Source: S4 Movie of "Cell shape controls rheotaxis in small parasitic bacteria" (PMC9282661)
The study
The authors put Mycoplasma, small wall-less bacteria that adhere to and glide over surfaces, in a glass flow chamber connected to a syringe pump, apply fluid flow at controlled speeds, and record what the cells do.

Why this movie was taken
It belongs to the tests in viscous fluid, meant to approach the mucus flow of host airways. Wild-type M. pneumoniae (strain M129) were allowed to bind to the glass and filmed in 0.50% methylcellulose, which raises viscosity. It is a single panel in phase contrast, with no fluorescent marker; cells appear dark on a grey background. M. pneumoniae experiments were done at 30°C unless otherwise stated. Flow at 3.2 mm/s, coming from the right side of the image, was applied at 30 s; a blue "Flow ON" label is printed in the later part. The printed clock (read as min:s) runs from 00:00 to 01:28 over 89 frames, about 1 s per frame. Field 80 × 60 µm (800 × 600 pixels, about 0.1 µm per pixel); no scale bar.

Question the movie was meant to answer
How do the cells on the glass behave before and after this flow is applied in viscous medium, in position, orientation, movement and number?

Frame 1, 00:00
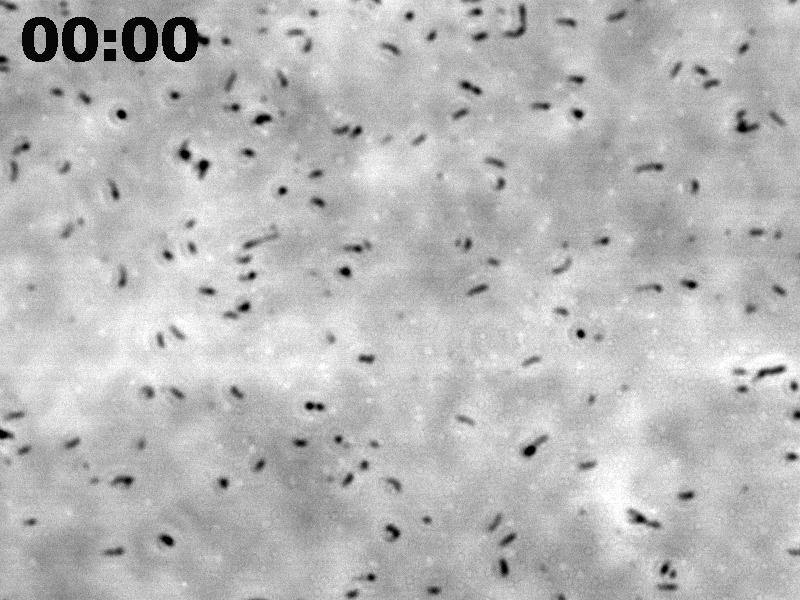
These *Mycoplasma pneumoniae* cells are holding onto the glass before any flow is applied: a little over a hundred are scattered singly or in small clusters, most of them short rods about 1–2 µm long. The species has no cell wall, and an internal cytoskeleton shapes one pole into an attachment organelle. From other work, P1 adhesin complexes on this organelle bind sialylated sugars, on host airway cells or on glycoproteins coating glass. Repeated binding and release, probably driven by movements of the organelle's internal core, pull the cell along organelle-first (PMC8498583).

Because grip and propulsion sit at one pole, the trailing body should act like a vane. Flow could swing it downstream, stall the cell or peel it off, and methylcellulose increases the drag at a given flow speed. The experiment asks which of these happens, and whether gliding acquires a direction.

The cells' long axes are not yet random: more than half of the rods already lie within about 30° of the coming flow axis, where chance would put a third, a baseline to remember. Loading flow may have left it. Some cells look compact and very dark, possibly tilted up from the glass, rounded or overlapping. The attachment organelle cannot be reliably identified here, so leading poles are unknown, and one frame cannot show which cells are gliding.

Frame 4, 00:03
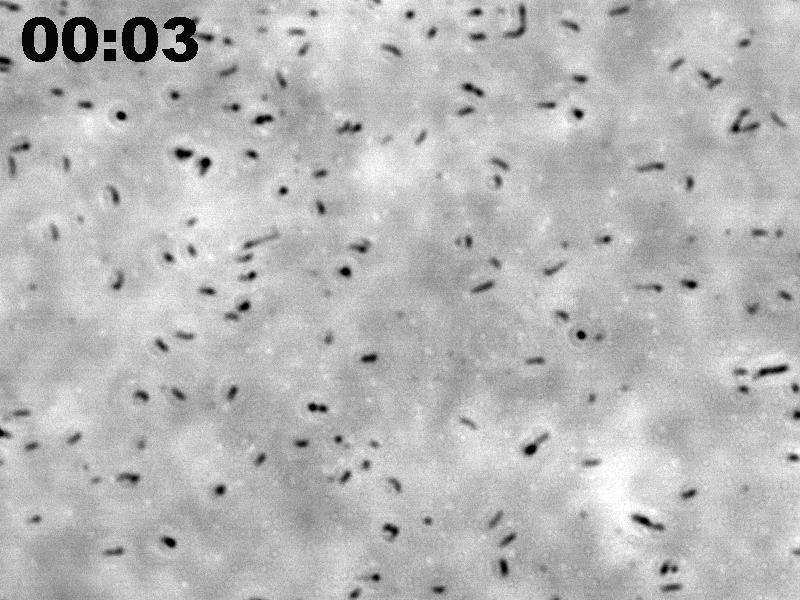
The cells are already gliding before any flow is applied, so their motors work in viscous medium. Individual cells advance by a few tenths of a micrometre up to about 1 µm in 3 s, while neighbours stay fixed, which rules out stage drift and bulk sweeping.

Many movers edge toward the side from which flow will come, but others head away or across. That possible bias is worth remembering; some cells might have been aligned by residual flow during loading, though three seconds cannot establish this.

Several cells also turn: one on the left swings from oblique to nearly parallel to the coming flow axis, and another pivots through its upright position. Gradual turning with little travel fits a body rotating around a gripping pole, though that pole is not resolved. A few compact dark cells open into a rod or a V-shaped pair, supporting tilt or overlap as the explanation for them. Others remain compact and immobile, still attached but not visibly propelling themselves.

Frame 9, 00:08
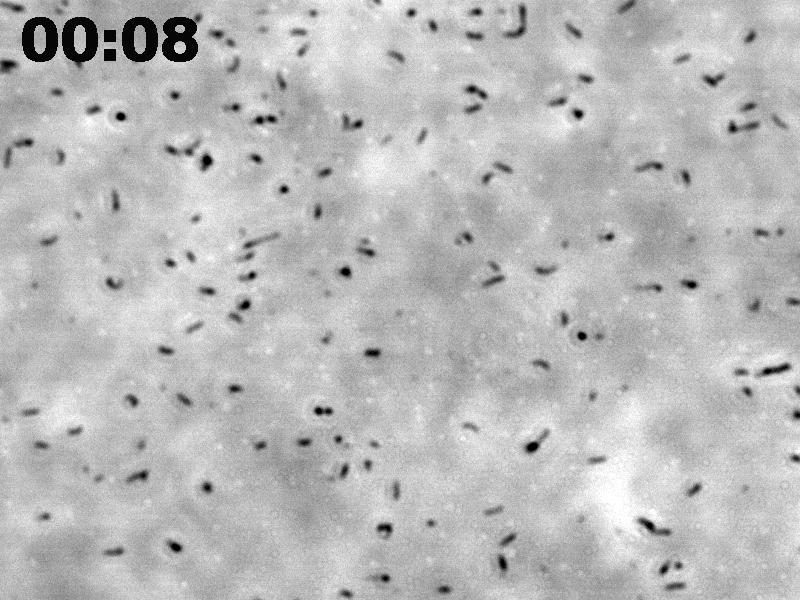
The cells keep gliding without flow, and their paths often curve. The faster ones cover roughly 1–1.5 µm in 5 s, a net speed of about 0.2–0.3 µm/s, in small steps from second to second, as expected from an adhesive motor rather than a jump or drift.

Several turn as they go: one rod at left advances while swinging about 45°, and others bend into crescents or a tight U. Without a cell wall, the body can flex, so the organelle probably steers and the rest follows. This offers a second explanation for the earlier turning, besides a body swinging about a fixed grip.

More movers still seem to head toward the future flow source, but clear exceptions go the opposite way or across, so the bias remains tentative. A compact clump now separates into distinct cells, again favouring overlap. Many compact cells and a few rods stay put, and I see no clear loss from the glass.

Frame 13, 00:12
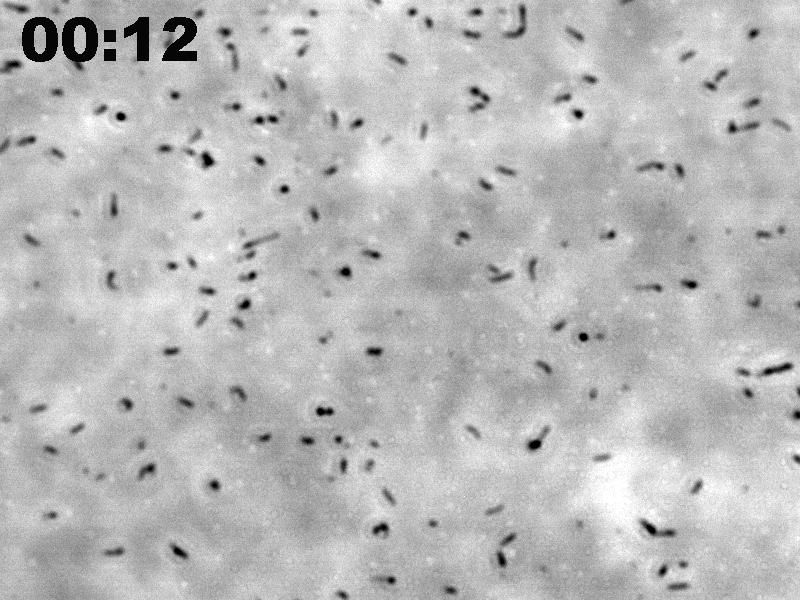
The cells keep gliding without flow, and some now change heading sharply under their own power. One crescent-shaped cell right of centre turns from nearly parallel to the coming flow axis to almost perpendicular in 4 s, arching and then partly straightening as it shifts sideways. A tight U at the far left opens into a straight rod, while another cell bends as it advances. This sequence supports steering by one pole, probably the attachment organelle, with the flexible body following.

Many movers again advance about 0.5–0.9 µm toward the future flow source. Yet one of the longest displacements, about 1.7 µm or 0.4 µm/s, is in the opposite direction, so any bias is not a field-wide rule. Two touching pairs separate, suggesting chance contacts or recently divided cells rather than firm clumps.

At least one compact dark cell also creeps along, so that appearance does not necessarily mean a stalled motor. Other compact cells, the hook-shaped cell or pair and the long chain barely move. I see no clear detachment.

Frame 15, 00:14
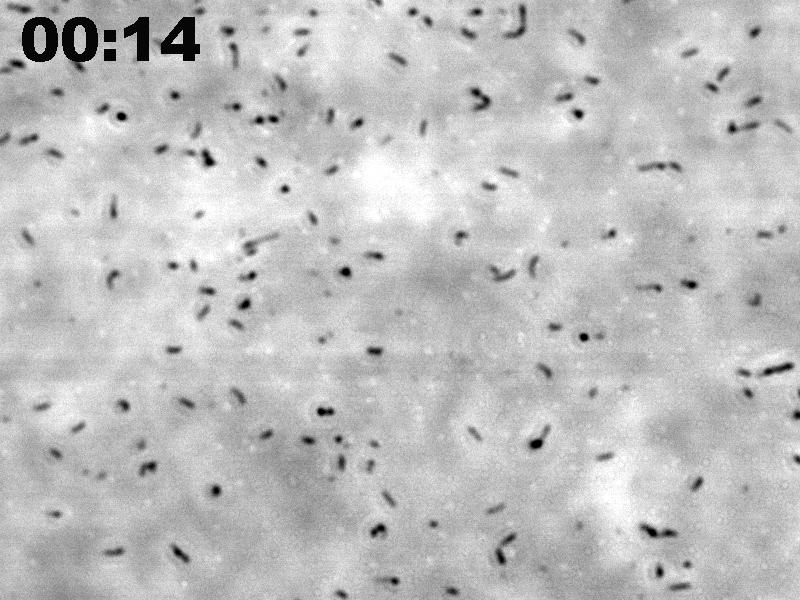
The cells keep gliding and steering without flow, and this time some are brought together. Near the upper right, a short rod swings from steep to almost level and its end meets a neighbouring row of cells. At upper centre, a gap between two cells closes into a zigzag. After the earlier separations, this supports chance contacts between independently moving cells, though a contact cannot show whether they stick to each other.

Right of centre, two rods turn from oblique to nearly parallel to the coming flow axis, yet one shifts toward the future flow source and the other away, each by about 0.4 µm. Alignment before flow therefore does not imply a shared heading. Elsewhere the arched cell at lower left straightens, while a rod touching a neighbour bows into a crescent, as expected of flexible, wall-less bodies.

One compact dark cell creeps about 0.5 µm. A faint, blurred spot appears at centre-left and persists, possibly a cell just above the glass, but too indistinct to count as newly attached.

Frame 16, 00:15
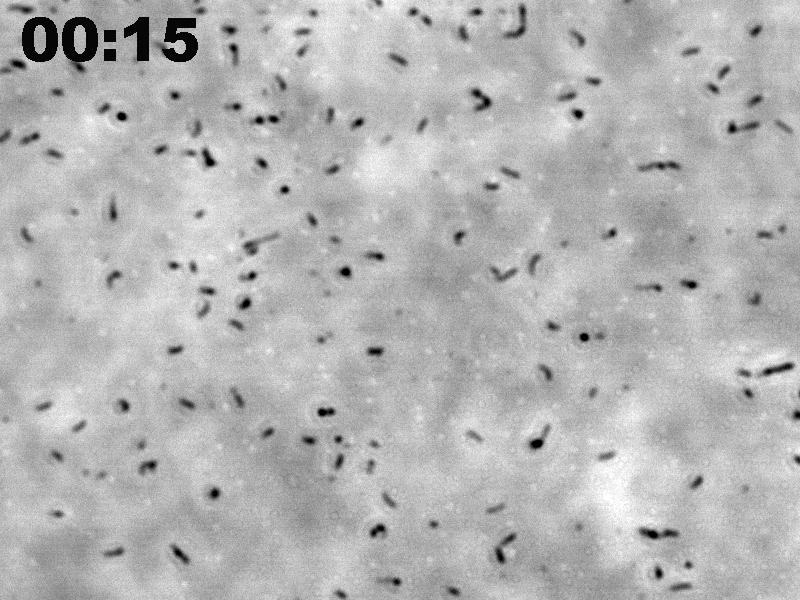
The cells keep gliding without flow, and within a single second the clearest changes are in heading and body shape rather than distance. Several rods shift about 0.2–0.3 µm toward the future flow source while round, dark neighbours hold position, so these are the cells' own steps at roughly the speed already measured.

Turning goes both ways. A pale rod below centre swings closer to the coming flow axis, while one near the top edge steepens away from it. With no flow yet, this probably reflects steering by individual cells rather than a common aligning force.

The flexible bodies bend and relax just as quickly: a straight rod at far left becomes curved and the crescent right of centre arches further, while one arm of the nearby V-shaped pair straightens. Bending is therefore reversible and not in itself a sign of flow drag. I see no clear detachment.

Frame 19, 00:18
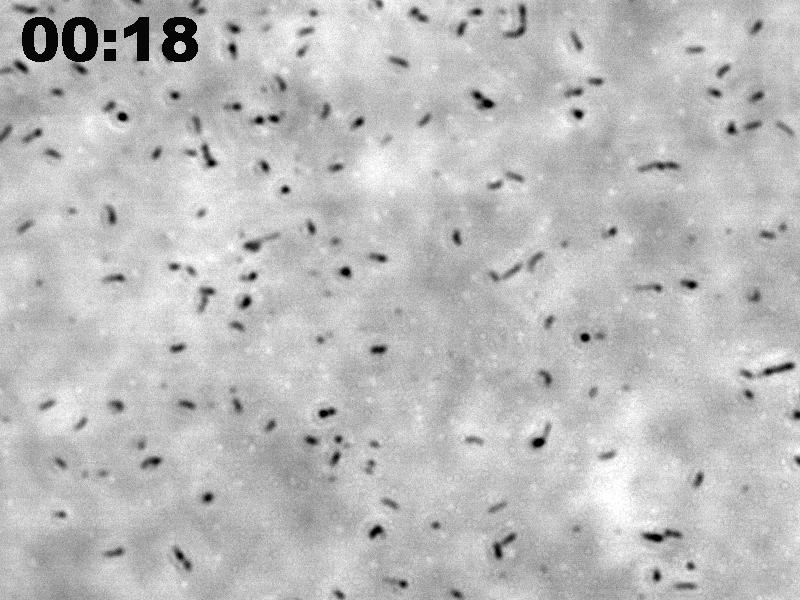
The cells keep gliding without flow, and one now shows steering almost step by step. In the hook-shaped cell at left, the darker end advances about 0.5–0.7 µm toward the future flow source while the bent-back part swings into line, leaving a gently arched rod after 3 s. That order fits a front pole, probably the attachment organelle, choosing the path and towing a flexible body, though the organelle itself is not resolved.

Nearby, a curved rod at the far left swings through upright to lean the other way, mostly within about a second. A rod right of centre instead steepens away from the coming flow axis, so headings are still set cell by cell.

A compact dark cell at lower left travels about 0.8 µm, partly away from the future flow source, at roughly the speed of the gliding rods. This strengthens the case that some compact cells have working motors; others remain fixed. I see no clear detachment.

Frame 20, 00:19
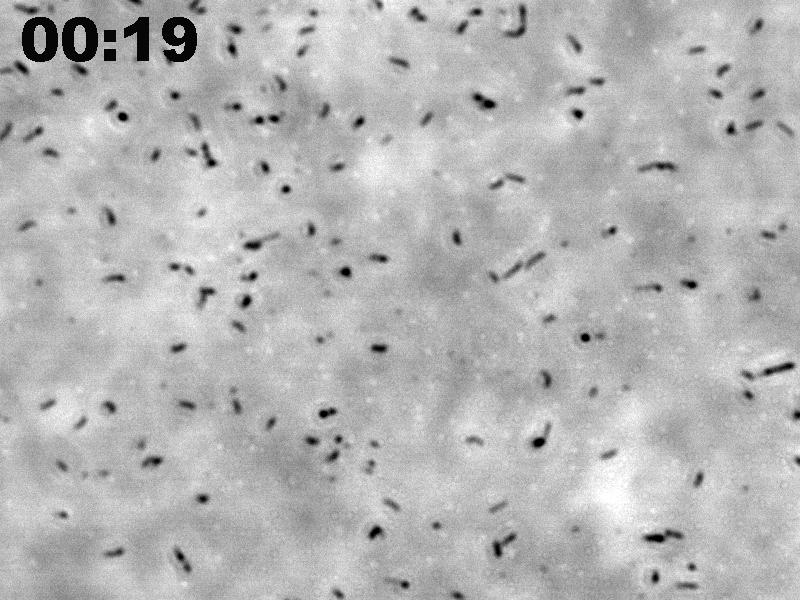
The cells keep gliding without flow, and the quickest movers in this second head away from the future flow source. The compact dark cell at lower left advances another 0.5 µm or so that way and now looks slightly elongated along its path. It probably lies flatter on the glass, as expected if its compactness came partly from tilt. Above it, a curved cell shifts about 0.6 µm in the same general direction while its body swings around to a steeper slant. Neighbouring cells barely move, so these are the cells' own bursts, faster than the earlier averages; gliding speed probably varies from second to second.

Steering remains individual. Right of centre, a short rod swings from steep to shallow almost in place, and a bent rod straightens into line with its neighbour. Near upper centre, a small step toward the future flow source closes the gap between two rods. I see no clear detachment.

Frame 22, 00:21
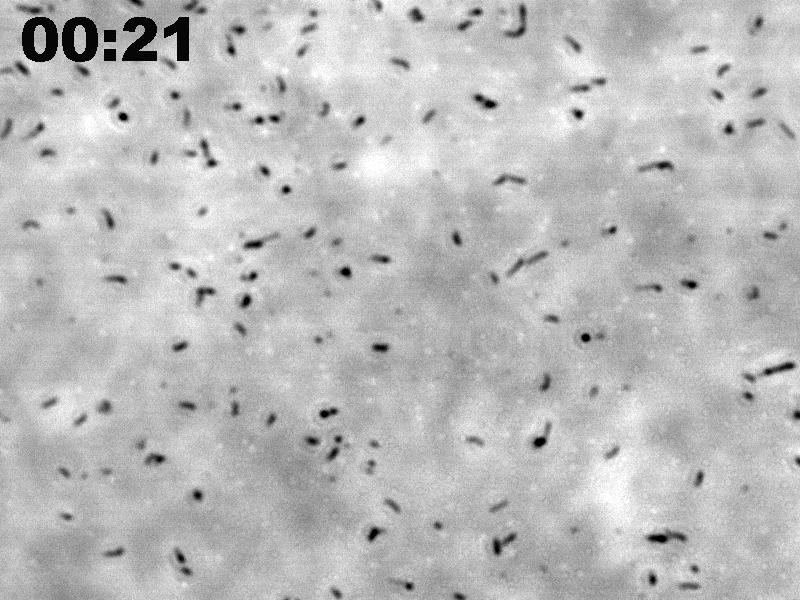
The cells keep gliding without flow, and over these 2 s their own steering again brings neighbours together and moves others apart. Right of centre, small steps and turns close the gaps in two pairs of rods, leaving one as a shallow chevron. At lower left, a two-lobed rod opens at its middle, so it was probably two touching or recently divided cells. None of these contacts stops the partners from bending or turning.

The compact dark cell at lower left travels another 0.6 µm or so away from the future flow source, but looks round again. Its brief elongation was therefore not a lasting settling onto the glass, and its posture probably changes while the motor runs. A slender rod at upper left heads the same way by about 0.8 µm while turning nearly upright, whereas several others edge toward the source. A short rod right of centre swings through the flow axis with little travel. I see no clear detachment.

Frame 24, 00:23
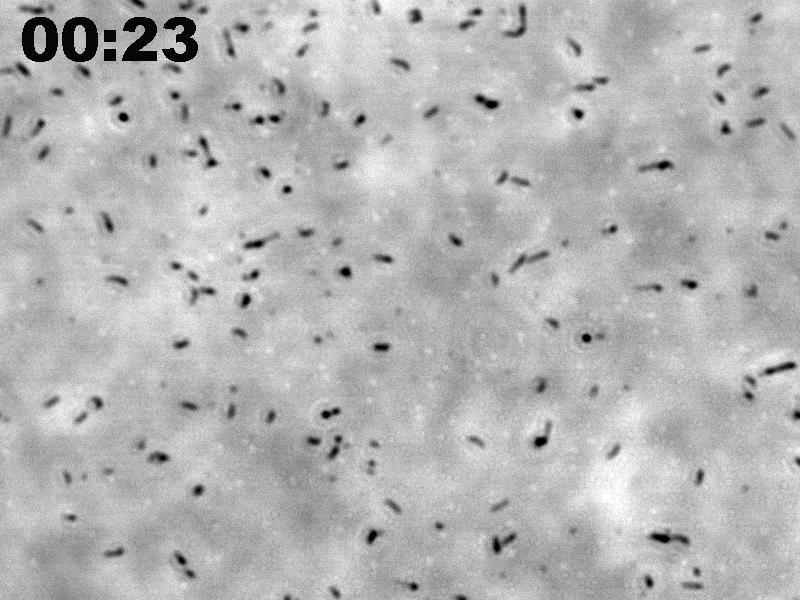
The cells keep gliding without flow, and neighbours that had met now part under their own power. The chevron right of centre, whose gap had just closed, opens again as its left-hand rod steepens, leaving a gap of a few tenths of a micrometre between the two ends, while the nearby joined pair stays in contact. At left, a bent, forked shape also resolves into two rods. Touching therefore does not commit cells to lasting adhesion, as expected if each motor pulls independently.

Cell posture changes in both directions. A round cell at lower left becomes a crescent while shifting up to about 0.9 µm away from the future flow source, whereas a rod below and right of centre shortens into a blurred, compact spot. Compactness is thus reversible, probably tilting or curling rather than a fixed cell type.

The compact dark traveller at lower left now moves about 0.5 µm across its former path, so it can also change heading. A far-left rod swings from nearly level to steep. I see no clear detachment.

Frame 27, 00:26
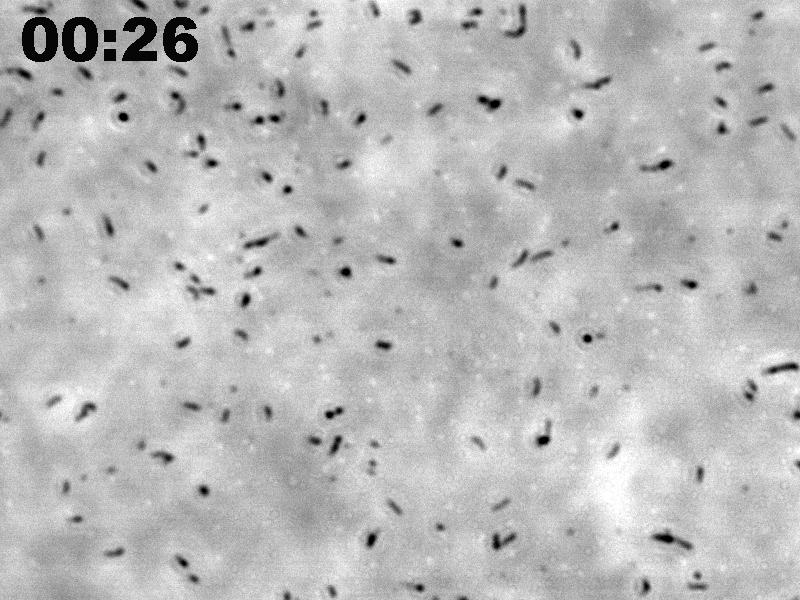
The cells keep gliding without flow, and one now completes a cycle of posture. The rod below and right of centre, which had shortened into a blurred spot, unfolds through a crescent and lies almost straight again, across the coming flow axis, within 3 s. Full recovery fits a body that tilts or curls off the glass while still anchored, probably by its attachment organelle, rather than a damaged or detaching cell.

Contacts also form and break. At lower left, the recent crescent meets a neighbouring rod end to end, making an S. Near upper right, a rod advances up to about 1 µm toward the future flow source and closes on its partner. At upper left, a touching pair instead parts.

Other upper-right rods shift about 0.4–0.6 µm toward the source, while a far-left rod turns steep and moves across that axis. The bias therefore persists but remains loose. I see no clear detachment.

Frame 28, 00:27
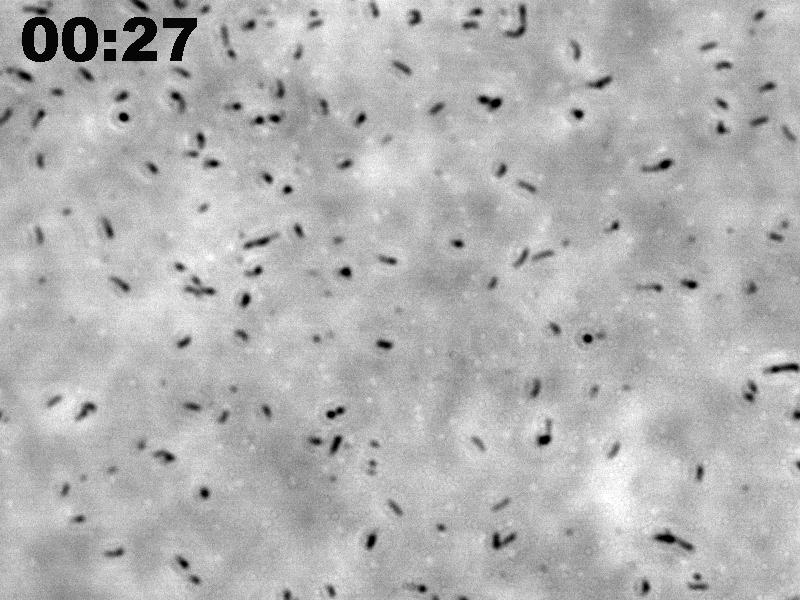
The cells are still gliding without flow, and one second brings only small steps and turns. The rod upper right of centre that had closed on its partner advances another 0.3–0.5 µm or so toward the future flow source, and a rod right of upper centre edges the same way by about 0.3 µm. The compact dark traveller at lower left instead moves roughly 0.2–0.3 µm across the axis, while nearby round cells hold position. Headings therefore still differ between cells.

Half a minute of individual steering has also worn away much of the alignment the population began with. About 44% of rods now lie within 30° of the flow axis, against 57% at the start, and the cells that stayed put kept theirs. This fits an inherited orientation that gliding randomises.

Body shape changes over the same second. A hooked cell at upper left partly straightens, and the rod that had recovered from its blurred, compact posture stays extended, which supports continued anchorage. I see no clear detachment, so nearly all these cells enter the flow attached, many with working motors and with only a weak common orientation.

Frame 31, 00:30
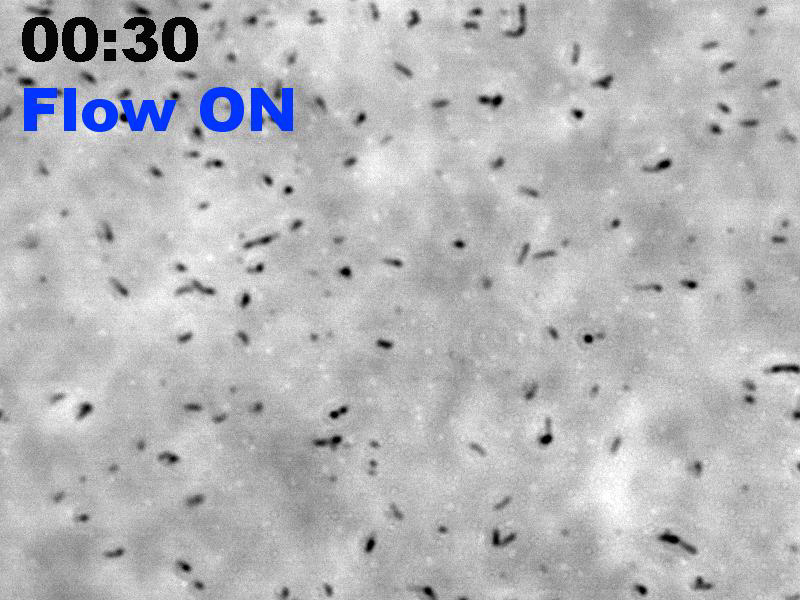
The cells meet the flow in this latest second, and nearly all keep their grip. I see no clear loss, although the label hides some cells at upper left. Fluid at the applied speed would cross this field in a fraction of a second (more slowly near the glass), so their adhesion probably withstands the first drag, unless flow is still building.

Flow already reverses the direction of movement. Up to about 29 s slightly more movers still advance toward the source than away, but in this last second eleven shift downstream, mostly by 0.2–0.7 µm, and only one upstream. Round dark cells and most rods hold position. A few rods, including two at left and one at lower centre, blur or fan out at one end, probably because a free part of the body swings during the exposure around a gripping pole; such swinging would also carry a body's centre downstream. The compact traveller at lower left becomes a paler, longer body closer to the flow axis, moving about 0.5 µm downstream in this second; flow may have laid it over, though it was already edging that way.

One flow frame cannot establish alignment or upstream gliding.

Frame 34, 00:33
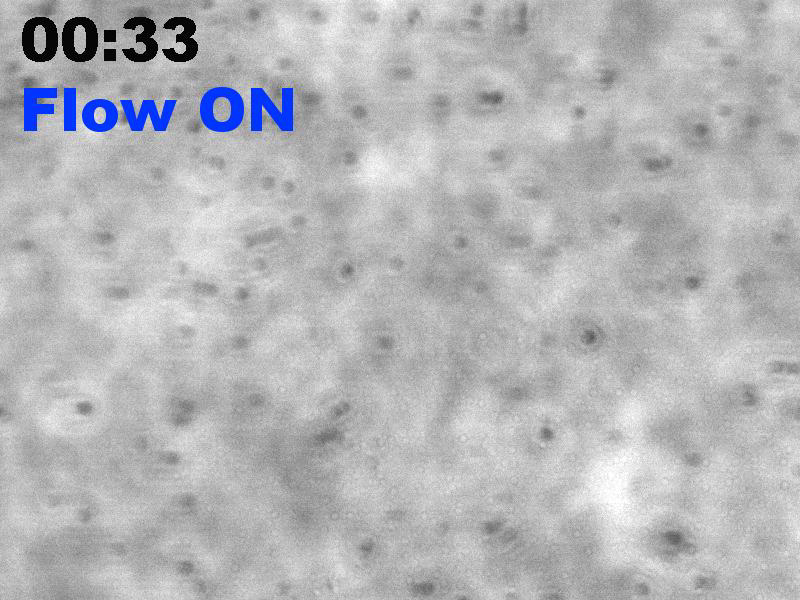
The attached cells now behave as weather vanes: by 31 s, several rods that lay steeply across the flow have swung nearly level, including one right of centre and others at left, lower right and lower centre. In the clearest, the upstream end stays nearly fixed while the rest swings downstream. Such a pivot suggests a grip concentrated at one pole, probably the attachment organelle, with drag turning the freer body. These similar turns within about a second contrast with the individual steering before flow. At left, another oblique rod levels more slowly, by 33 s.

Most recognisable cells keep their positions, but a few are dragged. A short rod at lower left moves roughly 3 µm downstream between 31 and 32 s and comes to rest beside another rod, and one right of centre gives way more gradually, by about 1 µm over 3 s. A cell can thus lose ground without leaving the glass, probably because adhesin bonds re-form as it is dragged.

From 31 s the whole field loses focus, probably because pressure from pumping viscous fluid bends the chamber glass, so the cells' paler, rounder look is not a posture change. Faint cells can no longer be followed reliably; their loss cannot be separated from blur, nor can slow upstream gliding be judged.

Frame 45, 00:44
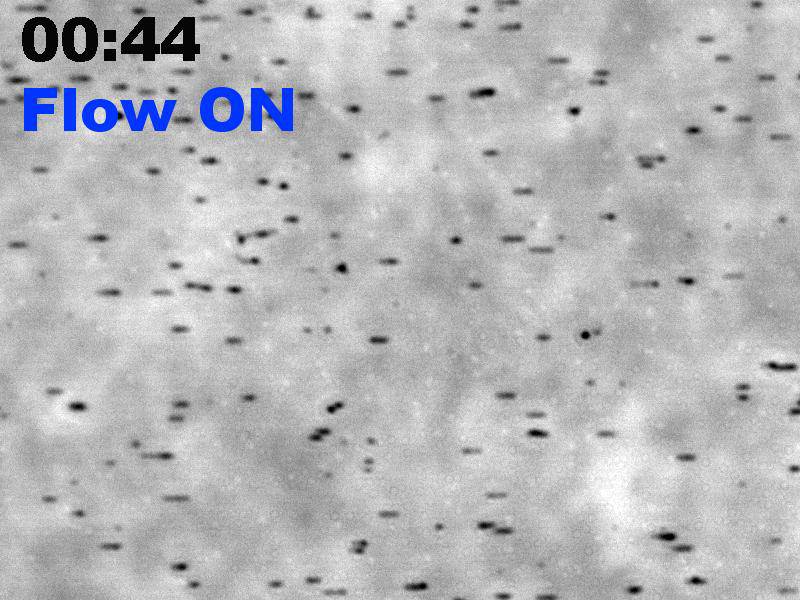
The cells have held onto the glass through about 14 s of viscous flow, and nearly all rods now lie along the flow axis. The headings were mixed just before flow, so this is a population-wide alignment that persists, as expected if drag keeps swinging the freer body downstream of an anchored pole. Some cells complied later: a dark hooked body right of lower centre is still bent at 38 s but has opened into two level rods by 44 s, so neighbours had probably braced each other. A few clustered or oblique pairs and compact dark cells remain exceptions.

Many faint rods have reappeared, so most of the earlier disappearance was focus loss, not detachment. Most cells keep nearly the same spacing, but the first seconds of flow cost several of them ground. At least four, at left, lower left, right of centre and upper right, sit about 1.5–4 µm downstream of their places at 30 s. They had got there by 38 s and have held since, so adhesin bonds probably caught them again. The rest share a downstream shift of about 0.4 µm; marks on the glass move about 0.25 µm of this, so much of it is the chamber, and the remainder fits bodies swinging behind their grip. I see no clear upstream gliding.

